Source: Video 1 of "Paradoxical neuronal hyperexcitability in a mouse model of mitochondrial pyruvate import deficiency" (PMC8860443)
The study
The authors delete MPC1, an essential subunit of the mitochondrial pyruvate carrier, in CamKIIα-expressing (excitatory, glutamatergic) neurons of adult mice using a tamoxifen-inducible Cre, and test what this does to neuronal activity and to the response to pro-convulsant drugs.

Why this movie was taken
It is the control (neuro-MPC1-WT, carrier intact) of a pair; the other movie shows a knockout slice. A cultured mouse hippocampal slice expresses the calcium sensor GCaMP6s under the synapsin promoter (greyscale, brighter when calcium rises). According to the methods, slices were pre-incubated for 15 min with 2 mM PTZ, a GABA receptor antagonist, then imaged after adding 50 µM carbachol, which induces network activity; both drugs stayed present. Single panel, CA1 area, spinning disk confocal, 10x objective, about 22 °C. Acquisition was 8.9 Hz (112 ms per frame); whether the file keeps every frame is not stated. The typical field was 420 × 420 µm with about 200 neurons, but this frame is not square; no scale bar or clock.

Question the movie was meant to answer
What spontaneous calcium activity do individual neurons show in a control slice under these drugs, how often, and how is it related between cells?

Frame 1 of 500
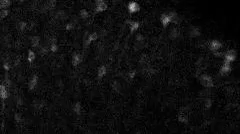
The tissue is the CA1 network of a cultured mouse hippocampal slice, where excitatory pyramidal neurons drive one another and local GABA interneurons, and the interneurons' inhibition normally keeps that excitation from spreading. The synapsin promoter puts GCaMP6s in both neuron types, so cell identity is not given by the signal. When a neuron fires, voltage-gated channels admit calcium and GCaMP6s brightens, then fades over a second or more, so closely spaced spikes merge into one rise. PTZ weakens GABA-A inhibition, while carbachol, through muscarinic receptors, is known to depolarize pyramidal cells, partly by closing potassium channels. With the pyruvate carrier intact, these neurons can still feed pyruvate to their mitochondria; the test is how often they fire under this push, and whether together.

At this moment the network shows no population-wide discharge: a few dozen somata stand out at varied, mostly low intensity, and the tissue between them, where dendrites and axons run, is dark. Several cells are dim with a darker centre, as expected when the sensor is kept out of the nucleus. The few brightest somata, near the tissue's apparent edge, may be active, or may simply express more sensor or carry higher resting calcium; one frame cannot separate these.

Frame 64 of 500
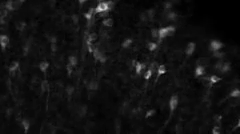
The network shows no population-wide discharge over this interval, about 7 s if every frame was kept. Small, changing subsets of somata light up, many others stay dim, and the tissue between them remains dark, so residual inhibition is probably enough to stop activity spreading. One soma near the tissue edge brightens, then dims in place, as expected when a burst lets calcium in and it is then cleared. By the end, three neighbouring somata are bright together, which could mean shared input or chance.

Several bright cells now show a process running away from the edge in a common direction, which fits pyramidal neurons with their apical dendrites pointing toward stratum radiatum.

Most of the visible cells are exchanged for others, yet the layer itself stays put, so the turnover is mainly neurons starting and ending their bursts. One pyramidal neuron near the edge shows this best: it is bright early, rises again near frame 24 and once more near frame 56, each time with the same dark nucleus and dendrite. Some outlines still blur or change as cells fade, probably because neurons at different depths overlap and fire at different times.

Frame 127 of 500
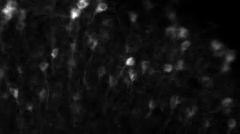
CA1 neurons make their first broad recruitment and then fall back to scattered firing, still with no population-wide discharge. Between frames 64 and 72 several pyramidal neurons near the edge load calcium into their apical dendrites while others join in mid-field and deeper in the slice, up to about nine starting within one frame step. The share of responsive neurons above half their own peak climbs to about 18%, then falls to about 6% by frame 100. Near-coincident onsets in distant cells suggest shared excitatory input under PTZ and carbachol, but most cells stay out of the wave.

The sparse firing that follows includes one mid-field neuron, probably pyramidal, which becomes bright along with its long process, then its soma dims and the process is lost as an adjacent soma brightens. Somata here rise within two or three frames, stay visible for roughly 10–30 frames (about 1–3 s if every frame was kept) and fade at fixed positions, as calcium entry during a burst followed by clearance should look in GCaMP6s.

The pyramidal neuron near the edge that had already fired repeatedly does so again near frame 107, with its dark nucleus and dendrite unchanged, which is good evidence of repeated spontaneous bursts. Outlines that appear to merge probably belong to neurons overlapping in depth.

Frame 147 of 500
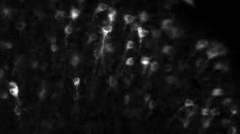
CA1 neurons build a second broad recruitment, firing in a staggered, partly clustered way: from about frame 131 several somata turn bright within about four frames (under half a second if every frame was kept), others follow over the next second, and the share of strongly active cells doubles from about 8% to 17%. Two neurons in mid-field come on one after the other, and each then holds its brightness and outline. That is what a burst should look like in GCaMP6s, with fast calcium entry and slow decay, slower still at 22 °C.

Late in the interval a pyramidal neuron becomes bright from soma into its forked apical dendrite, as expected if back-propagating spikes carry calcium entry into the dendrite. Nearby cells respond at different times and many stay dim, so any shared drive recruits subsets rather than the whole network.

One mid-field soma stays sharp and bright while its neighbours switch on in place, so these are separate calcium rises in fixed cells. The blurred clusters near the edge change shape, probably because overlapping neurons there fire at different moments.

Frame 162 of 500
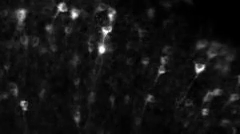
CA1 neurons are firing in turn: several cells are clearing their calcium while scattered others begin to load. The mid-field somata lit during the recruitment before frame 147 dim over the interval, about 1.7 s if every frame was kept, each in place and with its outline intact. New responders rise within two or three frames: an adjacent pair beside the fading cells, a very bright soma next to the pyramidal neuron's apical dendrite, then a neuron nearer the tissue edge that fills along its long process.

This fast-on, slow-off asymmetry fits brief bursts followed by extrusion and uptake of calcium, slowed by the sensor. The forked pyramidal neuron's soma stays bright and sharp at an almost constant level throughout, so it is probably still firing.

The fading cells do not fall together: one mid-field soma starts to dim about six frames before a close neighbour. Each neuron therefore seems to end its burst on its own schedule, and the new responders lie far apart, so recruitment remains partial and staggered.

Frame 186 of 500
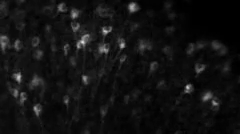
CA1 neurons keep being recruited in staggered small groups at about the rate that earlier cells clear, so the share of strongly active cells stays near 12–14% and no network discharge forms. First, one mid-field neuron fires nearly alone, with GCaMP6s brightening its soma and long apical dendrite within four frames. About a second later (if every frame was kept), several neighbours load together, plus separate cells near the edge and deeper in the tissue. At the end about eight scattered somata step up within a single frame. Shared excitatory input, with GABA-A inhibition weakened by PTZ and excitability raised by carbachol, could produce such clusters, but chance overlap is not excluded.

The first neuron and the one near the edge fade in place over 1–2 s, and their dendrites disappear before their somata. Thin dendrites clear calcium quickly, although their weaker signal would also drop from view first.

The forked neuron holds a constant level until about frame 176, some 30 frames after its onset, and only then dims with its outline fixed. That long plateau favours sustained firing over slow clearance of one burst.

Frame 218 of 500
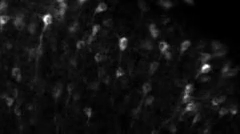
CA1 neurons keep taking turns: the cohort active at the start clears its calcium while different neurons fire, with no network-wide discharge. Firing first slackens, the share of strongly active cells dipping to about 8%, before a new sequence brings it to about 15%.

One mid-field neuron loads calcium in its soma and process near frame 194. About eight frames later a second joins nearby and, in the same step, a third brightens near the tissue edge. The first holds for about 13 frames, loses its process and then dims by half over roughly 1 s if every frame was kept, but the other two stay bright, suggesting longer bursts. A pyramidal neuron far from them then brightens from soma along its apical dendrite, consistent with back-propagating spikes, and a cluster near the edge follows.

Because a near and a distant cell start together, shared drive explains the sequence at least as well as excitation passed between neighbours. Excitatory connections between CA1 pyramidal cells are also known to be very sparse, about 1–2% of pairs (PMC8890743), though a cultured slice may differ. Chance remains possible.

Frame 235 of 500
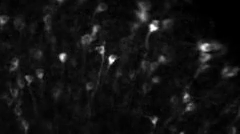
CA1 neurons are being recruited in quick succession, with new cells loading calcium roughly every three frames while the earlier cohort clears. One mid-field soma fires, then a second one a few cells away. Three widely separated neurons then come on within the same three-frame step (about a third of a second if every frame was kept): one with a curved process, one at the tissue edge and one deeper. Dimmer neurons follow, and last a pyramidal neuron brightens along its long apical dendrite.

Near-coincident onsets in distant cells hint at shared input that is not confined to neighbours, though chance remains possible. Many somata stay dim, so this is still not a network discharge.

The pyramidal neuron that fired just before loses its dendritic signal first, then its soma dims over 1–2 s. The new responders instead hold steady for about a second or more, and the curved process stays lit, suggesting continued firing or slow clearance there.

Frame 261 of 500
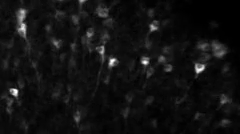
CA1 neurons pause and then fire in a new staggered wave. For roughly the first 1.5 s (if every frame was kept), most of the earlier cohort clears its calcium and few cells join, until only about 5% of responsive cells are strongly active near frame 251. Meanwhile a pyramidal neuron near the edge, faint at first, loads within about four frames, its nucleus staying dark and its process filling, as a distant neuron also comes on. By the next sampled step, two touching somata far from the edge, one with a long apical dendrite, and several mid-field cells follow. Recruitment across distant cells after a lull suggests a shared excitatory input, though most somata stay dim.

The edge neuron with the dark nucleus is the same one that filled along its process near frame 160, with the same triangular outline, so it has clearly fired again, about 90 frames later. A mid-field soma that lit near frame 223 fades to under half and then jumps back to full brightness at the same spot near frame 257, a second probable repeat.

The long-dendrite neuron in mid-field keeps its dendritic signal for nearly 3 s, so rapid dendritic clearance is not universal; continued spiking probably sustains it.

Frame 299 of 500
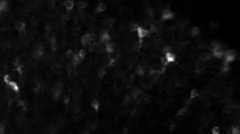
CA1 neurons complete a staggered wave, then enter the deepest lull so far, broken by a few strong responders. Two neighbouring somata load calcium together within about six frames, alongside cells deeper in the slice. Two pyramidal neurons far from them follow about 1.5 s later (if every frame was kept), filling into their processes. Most of this cohort then clears in place, as does the edge neuron with the dark nucleus, which took about 2–3 s. By frame 296 only about 3% of responsive cells are strongly active. The sparse firing that follows suggests shared drive has waned, although the remaining cells could be firing independently.

Late on, one soma dims as the neuron touching it becomes very bright with its dendrite, which could reflect local excitation or chance.

Near the edge, the neuron with the curved process dims and then brightens again near frame 270 with the same ring-shaped neighbour against it. Another cell lying along it lit a few frames earlier and adds to the signal, but the first soma's outline is recovered by frame 280, so it probably fired again.

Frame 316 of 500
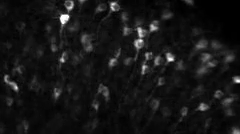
CA1 neurons break the lull with a broad recruitment: somata across the field load calcium over about 1.9 s (if every frame was kept), few of the active cells clear, and the share of strongly active cells climbs from about 3% to 17%, as in the wave near frame 72. One pyramidal neuron, invisible at first, becomes the brightest cell within three frames, filling its apical and basal dendrites. Three frames later several mid-field and deeper neurons join almost together, one along a long apical dendrite. A cluster near the edge follows, then more mid-field cells. Near-coincident onsets far apart favour shared excitatory drive, with PTZ weakening inhibition. That drive could come from CA3 axons, as CA1's own recurrent excitation is known to be sparse (PMC8890743), but its source is not visible here. The early neuron is not shown to be the trigger.

Onsets still span many frames and other cells stay dim, so this is partial synchrony, not one discharge. The first neuron's dendrites fade while its soma stays bright, again consistent with faster dendritic clearance. Several somata hold sharp, fixed outlines as others switch on, as expected of separate calcium rises.

The lull at frame 299 was therefore a brief pause, not a lasting loss of drive.

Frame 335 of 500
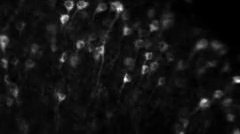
CA1 neurons hand over from the broad wave at frame 316 to a smaller, scattered set, so that recruitment passed without growing into a network discharge. Two touching mid-field somata dim together, one having already lost its dendritic signal, while immediate neighbours stay bright and sharp. Each cell therefore ends its burst and clears calcium on its own schedule.

Recruitment continues meanwhile. A pyramidal neuron loads beside an already active soma and fills a long apical dendrite, and a soma lying along that dendrite brightens later. One mid-field neuron and another far from it then come on within the same four-frame step. This pairing allows shared input, but with so many cells active it could be chance.

Once they start to drop, the mid-field pair falls by half in roughly five to nine frames (about 0.6–1 s if every frame was kept), smoothly and from frame to frame. The fall follows a long plateau, which suggests that firing was sustained and then stopped, leaving the cell to extrude and take up its calcium.

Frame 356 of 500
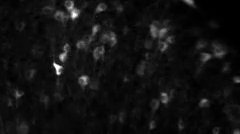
CA1 neurons hand activity on again, and this time a local sequence begins with one very strong responder. Within two frames a triangular neuron, dark before, becomes the brightest cell, with faint signal along its process. Two touching somata just edgeward brighten about three frames later, so it could be exciting them through local connections, although shared input or chance would give the same order. It then stays bright for about 17 frames (1.9 s if every frame was kept) while its process fades, suggesting a long burst or slow clearance.

One of that touching pair was already lit, dimmed, then brightened again, another candidate for repeated firing, though its outline changes enough to allow an overlapping cell.

Recruitment elsewhere is staggered: a deeper neuron, then a mid-field soma, then clusters nearer the edge. The earlier cohort clears meanwhile, and strongly active cells fall from about 16% to 8% by frame 350. The long-dendrite neuron keeps its process until about frame 353, then dims smoothly as a ring-shaped soma overlapping it lights up. The apparent change of shape is therefore one neuron giving way to another.

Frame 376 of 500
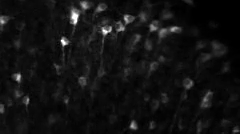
CA1 neurons produce another staggered recruitment, smaller than the one at frame 316 and dominated by pyramidal cells whose calcium rises reach far into their apical dendrites. Distant neurons load within the same four-frame step, and three frames later two touching neurons appear with a long dendrite while an already lit soma brightens further and fills its process. Another pyramidal neuron and a deeper one then join, both with long dendrites, as expected if back-propagating spikes carry calcium entry outward, and near frame 372 the forked neuron first seen at frame 147 fires again with the same outline. Near-coincident onsets far apart again favour shared excitatory drive, but they span about 2 s if every frame was kept, and many cells stay dim.

The earlier mid-field cohort clears in place meanwhile. The triangular neuron, steady before, loses most of its signal within about ten to fifteen frames, so its plateau was probably sustained firing and not slow clearance, as I had left open. The touching pair's dendritic signal fades before its somata do.

The already lit soma probably fired again before clearing, although an overlapping neighbour could add to its signal.

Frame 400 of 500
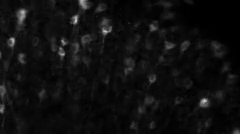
CA1 neurons let the pyramidal recruitment subside while a smaller, staggered set fires, so again the activity does not build into a network discharge. One neuron shows a clean single-burst profile: its soma loads within four frames, with the sensor excluded from its nucleus, then dims in place over about 20 frames (2.2 s if every frame was kept), slower than many of its neighbours.

Two neurons far from the edge then come on within one four-frame step, both with processes, while a cluster near the edge brightens. This allows shared input, though chance remains possible.

A strongly lit pyramidal neuron holds steady, then loses its dendritic signal and much of its somatic signal within about eight frames, probably as sustained firing stops. A soma just along its dendrite lights up as it fades. Another keeps a bright soma while its dendritic signal shortens toward the cell body, as expected if thin distal branches clear first or drop below detection.

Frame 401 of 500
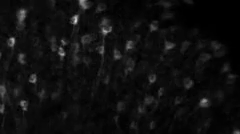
CA1 neurons show a small, scattered recruitment: about half a dozen somata spread from the deep side of the field to near the edge light up in a single frame step, while many neighbours keep the same brightness and outline. Several newly lit cells have dark nuclei, and some show short processes. One is the long-dendrite neuron seen near frames 235 and 335, just below the still bright forked neuron: its soma and long apical dendrite light together, as expected if a new burst sends back-propagating spikes outward. Shared excitatory drive under PTZ and carbachol probably recruits this subset, though many cells stay dim, so it is not a network discharge, and earlier steps had brought in as many cells or more.

The timing needs caution at this one step. Cells that were already fading lose about twice their usual one-frame share, so a frame or two is probably missing or was held here. Their order within the step is therefore uncertain, but the rises are real calcium entry in fixed cells.

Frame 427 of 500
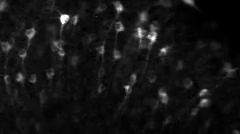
CA1 neurons move from adding active cells one or a few at a time to another broad, scattered recruitment, still short of a network discharge. For the first half only about 5–7% of responsive cells are strongly active. The brightest responder appears within five frames, with calcium filling its apical and several fine basal dendrites; the same neuron, with the same dendrites, opened the recruitment near frame 301. Its soma then holds for about 17 frames as its apical signal weakens, probably through sustained firing or slow clearance. Single neurons and pairs follow across the field. Within the last four frames cells join from deep in the slice to near the edge, one along a long apical dendrite. That spread again favours shared excitation, while the staggered lead-in could reflect local spread or independent bursts.

One soma gives the clearest evidence of closely repeated firing: lit since about frame 395, it dims, brightens near 411, dims and brightens again near 426 with the same position and outline, while neighbours stay sharp. Onsets about 15 frames apart mean a burst roughly every 1.7 s if every frame was kept, much shorter than the pause of about a hundred frames between the bright pyramidal neuron's two bursts.

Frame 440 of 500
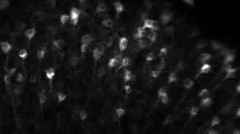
CA1 neurons extend the broad recruitment to its widest point in the movie so far, with about 22% of responsive cells strongly active at frame 436, and still no network discharge. In mid-field neighbours load one after another: one soma with a short process appears by frame 431, an oval neighbour within two more frames and a cell in the cluster nearer the edge with it, then at least two adjacent somata by frame 436. Local excitation could give this order. But distant neurons, one deep in the slice and one near the edge, had already loaded, and after a near-pause a scattered group joins by frame 440. Shared drive across the field is therefore the better explanation, with local sequences possibly arising by chance.

The deep neuron is useful evidence: its dim, dark-centred soma was visible beforehand and brightens in place within two frames, filling its process. That is a true calcium rise, not a cell moving into focus.

The earlier brightest responder loses its apical signal, then its soma dims over roughly five frames as a neighbour beside it becomes very bright. Its plateau was therefore probably sustained firing. Other members of the earlier cohort lose their long dendritic signals while their somata remain visible.

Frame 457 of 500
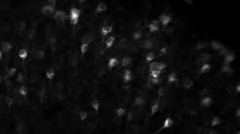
CA1 neurons are letting the broad recruitment at frames 427–440 run down, and only small sequences replace it, so strongly active cells fall from about 20% to under 10% and the network again stops short of a collective discharge. The oval mid-field neuron dims in place through successive frames and is almost gone after about 14 (1.6 s if every frame was kept), as expected when firing stops and calcium is cleared.

Meanwhile one soma loads by frame 443, and a neighbour on its edgeward side follows by 446, brightening further as calcium fills its process; this second cell is the forked neuron, firing again. Local excitation could produce that order, as could separate inputs. A neuron on the dendritic side, far from this pair, also comes on by frame 446 and stays bright, so recruitment is not purely local.

Two strong earlier responders hold until about frame 449–451, then dim, one losing its dendritic signal first. At the end, a few dark-centred somata begin to load beside cells that are still active.

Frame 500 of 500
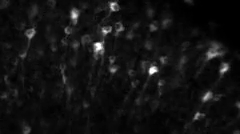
CA1 neurons finish the run-down, stay sparse, then fire in another scattered, more modest recruitment as the movie ends. Most of the old cohort clears by frame 479. Meanwhile one neuron near the edge peaks and fades, and a touching pair holds its calcium from frame 471 to 486, probably through sustained firing, then falls within seven frames. Between frames 486 and 493 pyramidal neurons load across the field, several into their apical dendrites. By frame 500 a very bright soma and others near the edge join, while an earlier ring-shaped responder has already lost its dendritic signal. Lulls broken by distant, closely timed onsets again suggest shared excitation under PTZ and carbachol.

The forked mid-field neuron, bright at frame 457 and faint by 464, is bright again at 500 with the same position and outline, its fourth clear burst after those near frames 147, 372 and 445.

Across the movie, this control slice shows staggered partial recruitment, never a whole-network discharge: at most about 22% of responsive cells are strongly active at once. Most of them fire more than once, typically two or three times in 500 frames. Overlapping cells blur these counts, and only the knockout comparison can test the carrier's role.

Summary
Hippocampal CA1 neurons are excited by CA3 and, more sparsely, by one another, and inhibition normally limits the spread. PTZ weakens GABA-A inhibition and carbachol raises excitability. Firing admits calcium, which GCaMP6s reports as a fast rise and slower fall.

Neurons load calcium in staggered groups throughout, some filling their apical dendrites, as expected if spikes back-propagate. Broader, scattered recruitments come near frames 64–72, 131–142, 200–211, 301–316, 336–341, 425–440 (the largest) and 486–491, separated by lulls, the deepest near 251, 296 and 405. The share of responsive cells above half their own peak swings between about 3% and 22%, so no whole-network discharge occurs. The layer stays in place and somata rise and fade at fixed positions, so the turnover is firing; shapes that change are mostly overlapping cells.

The movie lasts about 56 s if every frame was kept. Spacing looks even except between frames 400 and 401, where a frame or two is probably missing or held.

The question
The movie answers this largely. Individual neurons show spontaneous bursts: calcium rises in two or three frames, often holds on a plateau, and once falling halves in about five frames (roughly 0.6 s); the whole event is about 17 frames wide (1.9 s). Each of 173 responsive spots brightens clearly two or three times in the movie, about three times a minute if every frame was kept, and about 70% do so more than once. Clear repeats include the forked neuron (near 147, 372, 445 and 495) and one soma at 395, 411 and 426. Overlapping cells and dim events make these counts approximate.

Cells are only weakly related. Onsets cluster in time more than in time-shifted copies of the same events (about twice the variance), but neighbouring cells start together no more often than distant ones. That favours weak shared drive over spread from cell to cell; the drive itself is inferred. In the paired knockout slice the same measure shows six discharges that light about 75–90% of cells together. This is one slice of each kind, so the contrast fits a role for the carrier but does not establish it.

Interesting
1. Wave membership changes. One pyramidal neuron is bright at 316 and 500 but not at 400, while the forked neuron, bright at 186, 400 and 500, misses 316. Cells may belong to overlapping ensembles, or join by chance. Recurrence is certain; ensembles are a guess. Test: ask in a longer recording whether the same pairs recur together more than shuffled onsets allow.

2. Lulls separate recruitments (251, 296, 405). Synaptic depression, afterhyperpolarization or remaining inhibition might end each wave. Confidence in the lulls is high, in the cause low. Test: record from pyramidal cells and interneurons during imaging, then block residual GABA-A currents or glutamate transmission, or cut the CA3 input.

3. Dendritic signal often disappears before somatic signal (186, 316, 440), yet one dendrite stays lit for nearly 3 s of nominal time around 261. Thin branches may clear calcium faster, with continued spiking sustaining it; weak signal dropping below detection could look the same. Confidence is moderate. Test: image dendrites at higher magnification while patching the soma.

